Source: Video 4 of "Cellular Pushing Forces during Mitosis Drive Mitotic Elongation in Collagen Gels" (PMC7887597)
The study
The authors embed single MDA-MB-231 human breast cancer cells in 3D type I collagen gels of low, medium and high density (1, 3 and 5 mg/mL), film them dividing, and ask how cells change shape during mitosis inside a confining matrix.

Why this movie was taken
It is the high-density example (5 mg/mL) in a series comparing gel densities. Cells were synchronized with thymidine and then STLC (prometaphase arrest), released and encapsulated, so they enter division without time to spread. Left: confocal image with RFP-histone (red, chromosomes), GFP-alpha-tubulin (green, microtubules) and collagen fibers by reflectance (white/grey). Right: map of matrix displacement calculated by tracking the collagen fibers (particle image velocimetry); black arrows are displacement vectors, colour is presumably magnitude (warm = larger; no colour scale shown). The right panel is black in the first frame. Scale bar 10 µm. Frame interval is not stated. The match to the high-density movie rests on file name and numbering; no density label is printed.

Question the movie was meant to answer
In a high-density collagen gel, does the surrounding matrix move while a cell divides, and if so where, in which direction and when?

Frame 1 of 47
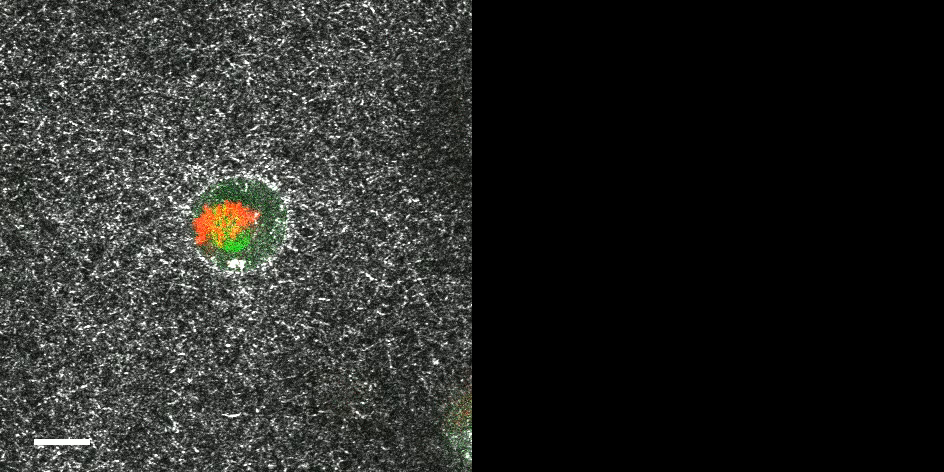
A single MDA-MB-231 breast cancer cell is in early mitosis, probably prometaphase, enclosed by a dense mesh of type I collagen. RFP-histone shows condensed chromosomes in one ragged, off-centre mass, not yet a metaphase plate, and GFP-tubulin is concentrated in a compact focus against and partly within it. This fits a cell just leaving STLC arrest: STLC blocks the kinesin Eg5, which normally pushes the spindle poles apart, so arrested cells hold a monopolar spindle. Whether a second pole lies outside this optical section cannot be told.

The cell is nearly spherical, about 17 µm across, and has no protrusions, as expected if actomyosin cortical tension and osmotic pressure keep it round and it had no time to spread. Collagen fibres lie directly against its surface, with a brighter rim along parts of the boundary, so any change in shape should load the matrix.

After release, Eg5 should restore a bipolar spindle, after which anaphase elongation would push outward along the spindle axis and the actomyosin ring would draw the equator inward. The experiment asks whether those forces move this dense gel, where and when. The displacement map is still blank, so it gives no information on matrix movement yet.

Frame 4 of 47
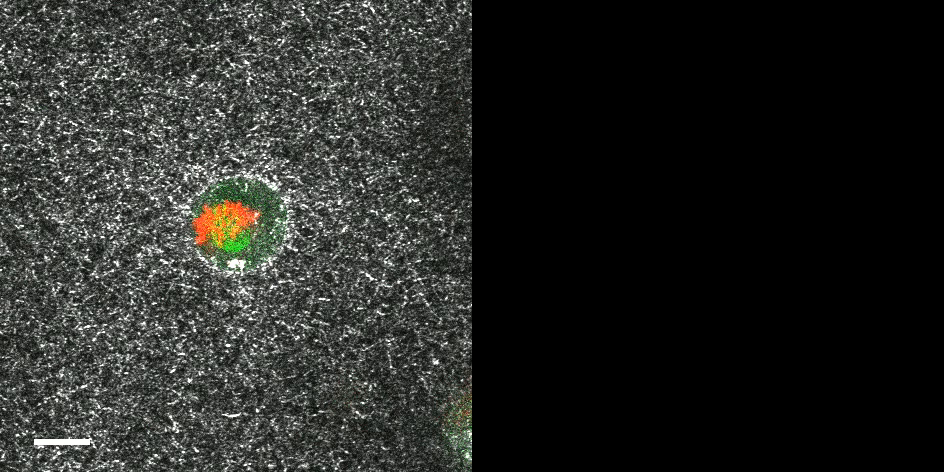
The cell is still in the same prometaphase-like state, with no visible progress toward a bipolar spindle or a metaphase plate. The RFP-histone mass keeps the same ragged outline and off-centre position, GFP-tubulin stays in one compact focus beside it, and the cell remains round against unmoved collagen fibres.

This stillness should not be read as evidence of a mitotic delay. Chromosomes in living prometaphase cells normally jostle as microtubules capture and release kinetochores, yet even the finest details here match, so these frames probably repeat a single time point. They therefore cannot show whether Eg5 has recovered from STLC or whether the spindle assembly checkpoint is holding the cell. The displacement map is still blank, which is an absence of data rather than a measurement of zero matrix movement; this state serves as the visual reference for later changes in cell shape and collagen.

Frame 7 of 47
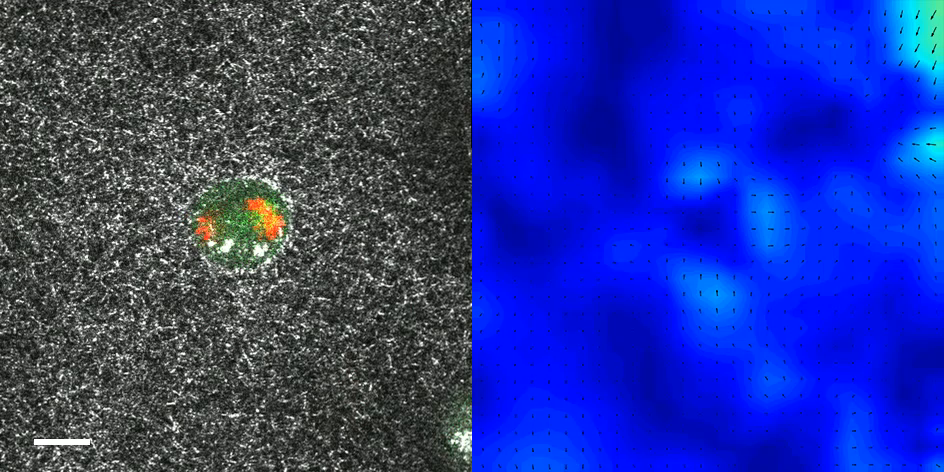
The cell has entered anaphase, so it must have recovered from STLC enough to build a bipolar spindle and satisfy the checkpoint; metaphase fell between the views shown. RFP-histone now marks two chromosome masses about 11 µm apart near opposite sides of the cell, with GFP-tubulin spread between them, probably as the central spindle. Their unequal size may reflect a spindle tilted through the optical section, though missegregation cannot be excluded.

The cell is already about half a micrometre longer along the segregation axis and as much narrower across it, without a clear furrow. The first displacement map fits this shape change: collagen moves outward beside the larger chromosome mass and inward on both equatorial flanks, with only weak movement at the other pole. The fibres have moved only about 0.1 µm since the prometaphase view, so the dense gel yields locally and slightly. Anaphase elongation is probably pushing the matrix at the pole, while the narrowing equator draws in adhering or elastically recoiling fibres. Because the preceding view is prometaphase, some of this movement could have begun in the unseen metaphase. The larger vectors at the far field edge lie away from the cell, where the fibres are dim, and may be tracking artefacts.

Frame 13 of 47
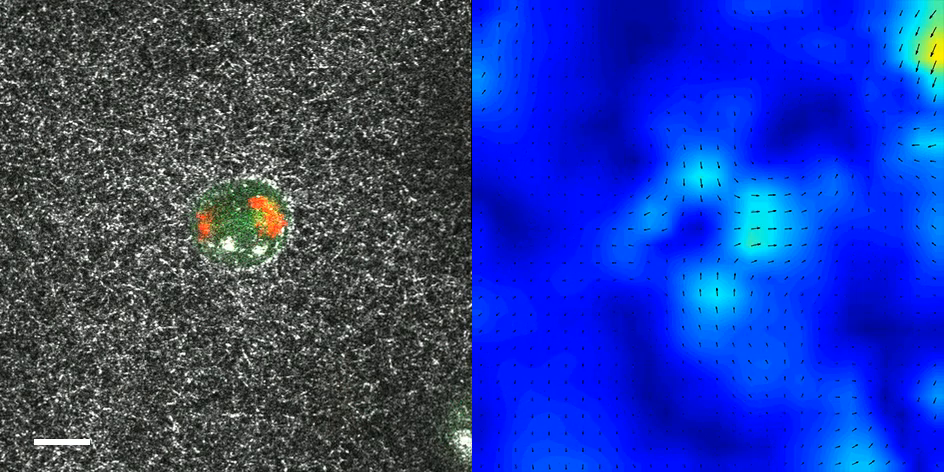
The dividing cell is deforming its matrix more strongly, now along both axes. Collagen moves outward at both poles, more beside the larger chromosome mass than beside the smaller one, where outward motion has become clear, and inward on both equatorial flanks, fading within roughly a cell diameter. Fibres have moved a few hundredths to a tenth of a micrometre further in the same directions, so the map shows displacement accumulating from the prometaphase reference, and the deformation is continuing rather than being held.

The RFP-histone masses have moved only about 0.4 µm farther apart, and the cell has lengthened by about the same amount while flattening slightly across the division axis. These small changes match, so spindle elongation and equatorial actomyosin squeezing a nearly constant volume toward the poles both remain possible drivers; no furrow is visible yet. Because the gel set around an already rounded cell, recoil from earlier compression is a weaker explanation for the inward motion; adhesion or suction of gel and fluid behind the retreating surface remains possible. The far-edge signal has also grown, so it cannot be attributed to this cell.

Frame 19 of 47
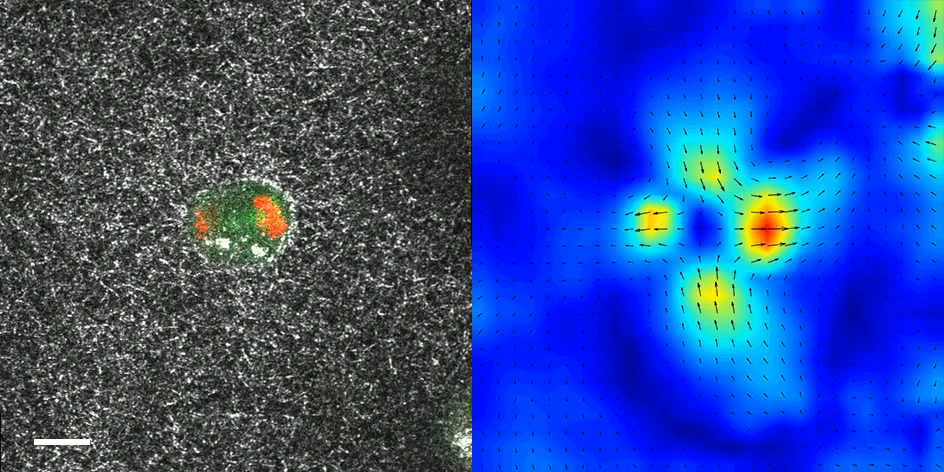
The cell is elongating in anaphase, and the collagen is giving way at both poles. Outward displacement has risen sharply beside each RFP-histone mass and now exceeds the inward displacement at the equatorial flanks, which has also grown. The smaller-mass pole, previously weak, has nearly caught up, so the push is now closer to symmetric. The cell is slightly longer and the chromosome masses sit a little farther apart, so spindle elongation may contribute alongside cortical squeezing.

The equator is flattened but still not clearly furrowed, so matrix movement begins before obvious ingression. Inward displacement reaches more than a cell diameter from one flank, while the polar peaks are more compact. In other collagen gels, fibres carry tension far but buckle under compression, which could explain this; adhesion to the flanks or sideways contraction of gel stretched along the division axis could also contribute. The far-edge signal weakened as the signal around the cell grew, supporting a separate origin.

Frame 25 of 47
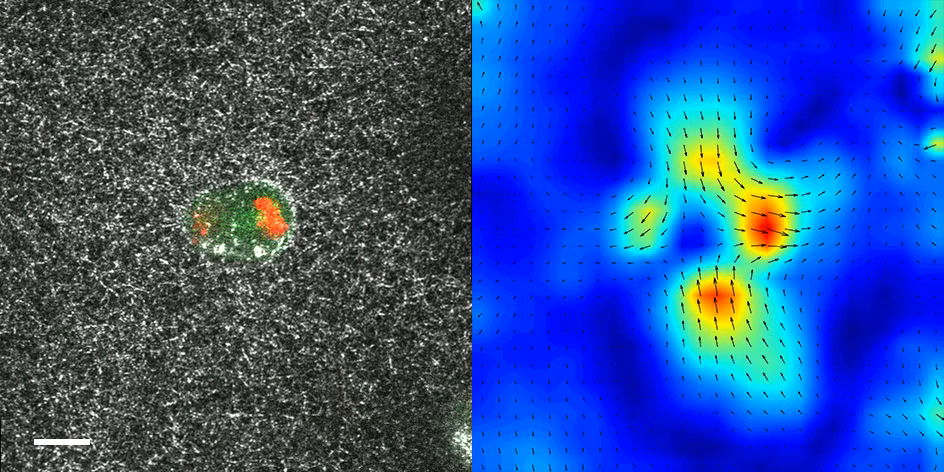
Equatorial contraction now moves most of the surrounding collagen, consistent with the cell passing from anaphase elongation into early cytokinesis. Inward displacement has grown on both flanks and, on the stronger flank, nearly matches the mapped peak beside the larger chromosome mass. The cell is about 0.6 µm narrower across the division axis and the opposite flank has begun to slope inward, possibly a one-sided early furrow. The cell is also about 1 µm longer, although the RFP-histone masses are only about 0.3 µm farther apart in this plane, so the polar surfaces have advanced beyond the chromosomes. An actomyosin ring assembling at the equator and squeezing cytoplasm poleward is the likely motor, although myosin is not labelled.

The larger-mass pole holds its mapped displacement. The map weakens at the smaller-mass pole and its vectors turn obliquely, yet the cell edge there has moved outward and nearby fibres have not moved back, so this is not a retraction. That smaller mass is also fainter and more broken up, while the larger one remains compact; tilting out of the optical section is therefore likelier than decondensation, and would hide some polar pushing.

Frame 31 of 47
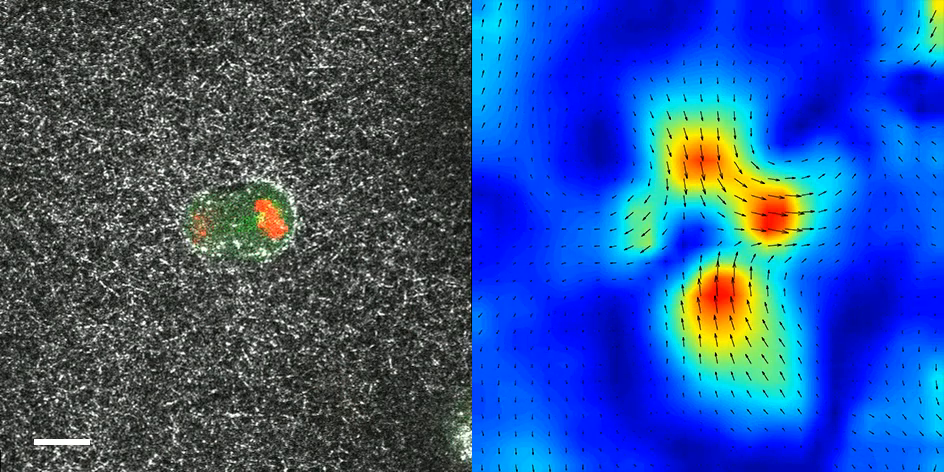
The cell is pressing on with early cytokinesis, and in the map its equator now displaces collagen about as strongly as the larger-mass pole does. Inward displacement has risen on both flanks, with the stronger flank matching that pole and the other close behind. The cell has narrowed by a further 0.7 µm or so without lengthening clearly, and the shallow slope noted earlier has become a clearer indentation beside the larger-mass half, which looks rounder, supporting an early, mainly one-sided furrow. Collagen moves most on the less indented flank, so matrix movement does not simply mirror furrow depth in this plane.

The RFP-histone masses have not separated measurably further, so continued spindle elongation is an unlikely source of the new equatorial movement; actomyosin contraction is more probable. Collagen still follows the narrowing surface, through adhesion, suction or sideways contraction of axially stretched gel.

Fibres close to the larger-mass pole keep moving outward. The mapped signal at the other pole has declined, but fibres near it have not moved back, so the pole has slowed at most. Its chromatin remains faint, and bright granules inside the cell have largely left the plane in the same interval, which supports a tilting or shifting optical section over a loss of polar force.

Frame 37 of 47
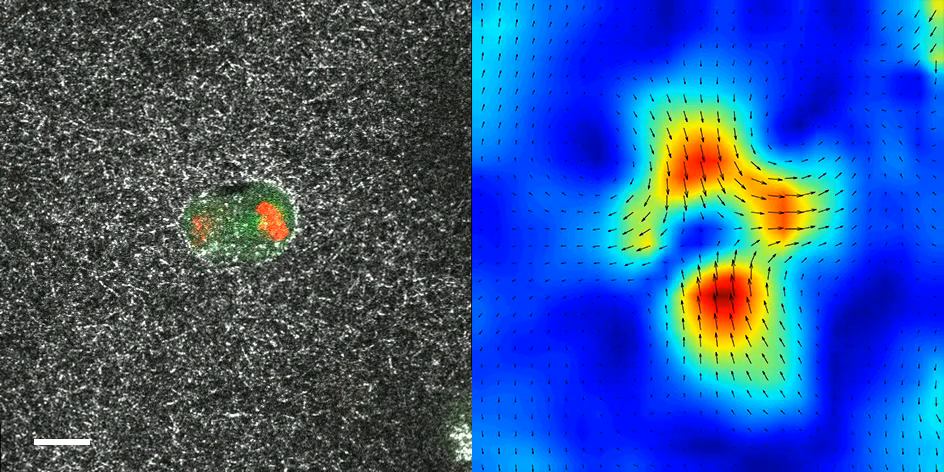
Inward collagen displacement has reached its highest mapped values at both flanks, but the new movement is shifting back to the poles. The flank total is the largest in the map on the less indented side, and on the other it exceeds the mapped peak beside the larger chromosome mass. Yet fibres on both flanks moved in by only about 0.02 µm since the last view, whereas fibres close to the larger-mass pole moved out by about 0.1 µm and those at the smaller-mass pole also advanced. The dip in the mapped polar peak is therefore not a retreat; equatorial displacement reaches farther from the surface, while polar displacement is concentrated beside it.

The cell is about 0.6 µm longer and its waist about 0.7 µm narrower, while the RFP-histone masses have separated only about 0.4 µm. This favours cytoplasm squeezed from the equator filling the future daughters, although a spindle contribution cannot be excluded. The smaller chromatin mass is easier to see, perhaps because the cell has tilted slightly back into the section.

At the indented flank, a dark, fibre-poor space beside the surface looks wider. If it is a real gap, the cortex is ingressing faster than the collagen follows, which would explain why the waist narrowed while fibres outside almost stopped. Complete abscission is not visible.

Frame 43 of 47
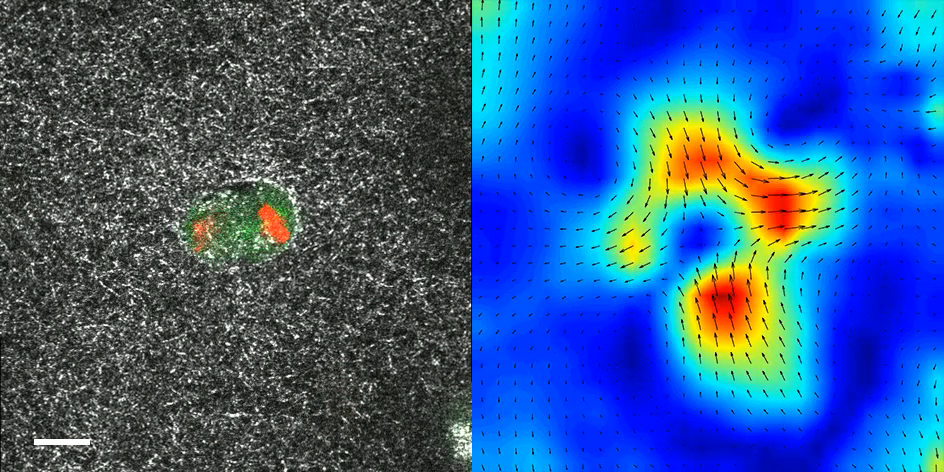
The dividing cell is still pushing collagen outward at both poles, while inward movement at the equator has stopped. Mapped outward displacement has risen beside the larger RFP-histone mass, where it now exceeds that at the indented flank, and slightly beside the smaller mass. Fibres close to the larger-mass pole have moved out by a further 0.1 µm or so. Collagen at the indented flank has slipped back by about 0.02 µm and has held still at the other, which remains the strongest mapped site.

Because both poles moved outward together, drift of the whole cell or cytoplasm simply shifting between the daughters is unlikely. The cell is about another 0.6 µm longer, but the chromatin masses are no farther apart in this plane, so polar cortex and cytoplasm probably advanced beyond them, driven by cortical squeezing or relaxation of the polar cortex. In cultured human cells, actin is cleared from the poles near the advancing chromatin during anaphase (PMC8490981), which would make the poles easier to push out; actin is not labelled here.

The waist is no narrower and the fibre-poor gap looks smaller, so ingression has paused in this plane and is no longer outpacing the collagen. The larger chromatin mass is now a compact bar, consistent with late anaphase and no visible decondensation; the smaller mass is brighter again, as expected if more of it lies in the section. GFP-tubulin shows no distinct midbody.

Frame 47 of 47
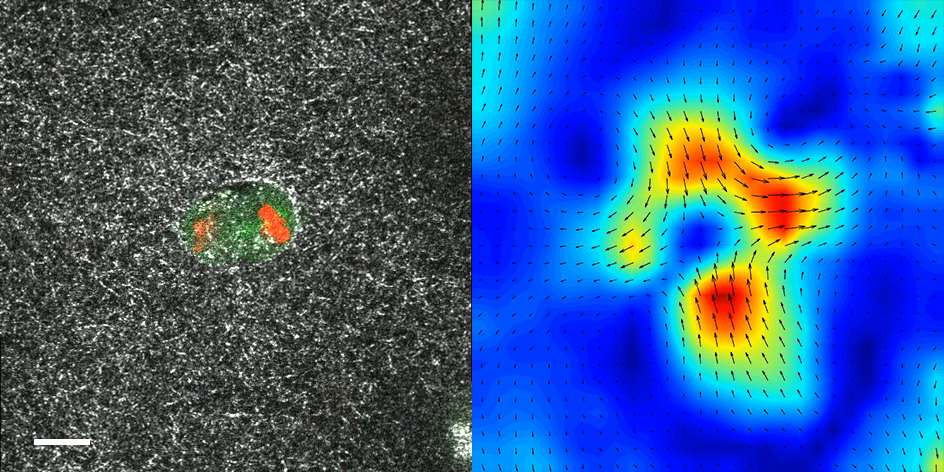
The cell ends the movie in the same late-anaphase, early-cytokinesis state, with no visible progress. RFP-histone, GFP-tubulin, the shallow one-sided furrow and every displacement vector match the previous view down to fine detail, so these frames probably repeat one time point. They cannot show whether the actomyosin ring has stalled, whether the gel has reached force balance with the cell, or whether the equatorial plateau I noted would have lasted.

Taken together, the collagen does move during division even in this dense gel: outward at both poles, unequally, and inward at both equatorial flanks, by roughly 0.2 to 0.6 µm a few micrometres from the starting surface. This movement is present in the first map, with anaphase already under way, and precedes any obvious furrow. Outward motion beside the larger-mass pole continued through every view, whereas equatorial motion slowed to a stop. Spindle elongation may contribute, most plausibly early while the chromosomes were still separating; later lengthening with little further separation suggests cortical squeezing, an inference without labelled myosin or a perturbation. Completed cytokinesis and matrix recoil are not shown, so whether the deformation is elastic or permanent remains open.

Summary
A rounded MDA-MB-231 cell divides inside dense collagen, and its changing shape displaces the surrounding gel. Times are frame numbers because the interval is not stated; the file holds only eight distinct views. At frames 1–4 RFP-histone marks one ragged prometaphase mass beside a compact GFP-tubulin focus, as expected just after STLC release. By frame 7 the chromosomes have separated, so a bipolar spindle formed and the checkpoint was satisfied between the views shown. From frames 7 to 19 the cell lengthens and collagen moves outward at the poles and inward at the equator. From frames 25 to 37 the equator narrows, a shallow one-sided furrow appears and inward displacement reaches its maximum. Equatorial movement then stops by frame 43, while outward movement beside the poles continues; frame 47 repeats that state. The cell ends roughly 4 µm longer (about 17 to 21 µm) and 3 µm narrower than at the start. The chromosomes separate from about 11 µm at frame 7 to 12 µm at frame 19 and little more afterwards. Cortical contraction squeezing cytoplasm poleward probably drives the later deformation, but myosin was not labelled. Abscission is not shown.

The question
Yes, in this cell the matrix moves during division. Collagen moves outward along the division axis at both poles and inward at both equatorial flanks. Tracking the fibres gives the same directions and shows that the maps accumulate from the prometaphase view. Displacement is about 0.1 µm at frame 7 and roughly 0.2–0.6 µm by frame 43 a few micrometres from the starting surface. Equatorial motion is fastest by about frame 19, slows, and stops by frame 43; motion at the larger-mass pole continues in every view. The equator has the highest mapped values at frame 37, but close to the cell the larger-mass pole has moved fibres at least as far; polar displacement fades faster with distance. The movement precedes an obvious furrow. Its onset is unresolved, because no view falls between prometaphase and anaphase and no interval is given. One cell in one plane cannot establish causes or the effect of density. The study's legend identifies this movie as the high-density gel.

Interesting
First, the poles load the gel unequally: displacement is stronger beside the larger chromatin mass throughout. This could reflect a tilted axis, unequal polar cortex or local gel stiffness. Fading of the smaller mass and loss of granules from the plane favour some tilt. I am confident of the in-plane asymmetry, not its cause; 3D stacks with volumetric displacement tracking would separate these.

Second, between frames 31 and 37 the waist narrows by about 0.7 µm while fibres outside the flanks move only about 0.02 µm, and a fibre-poor gap appears at the indented flank. Weaker adhesion might let the cortex ingress there without dragging fibres. The mismatch is measurable, but confidence in the gap is low because it could be optical. Integrin blocking, with labelled membrane and collagen, would test it.

Third, spindle and cortex are not separated here. Late lengthening with little chromosome separation suggests cortical squeezing, yet the legend of the study's laser-ablation movie reports that beads near the cell retract toward it after the spindle is cut, so spindle pushing also loads the gel. Combining spindle ablation with acute myosin inhibition in this dense gel would show how much each contributes, and when.

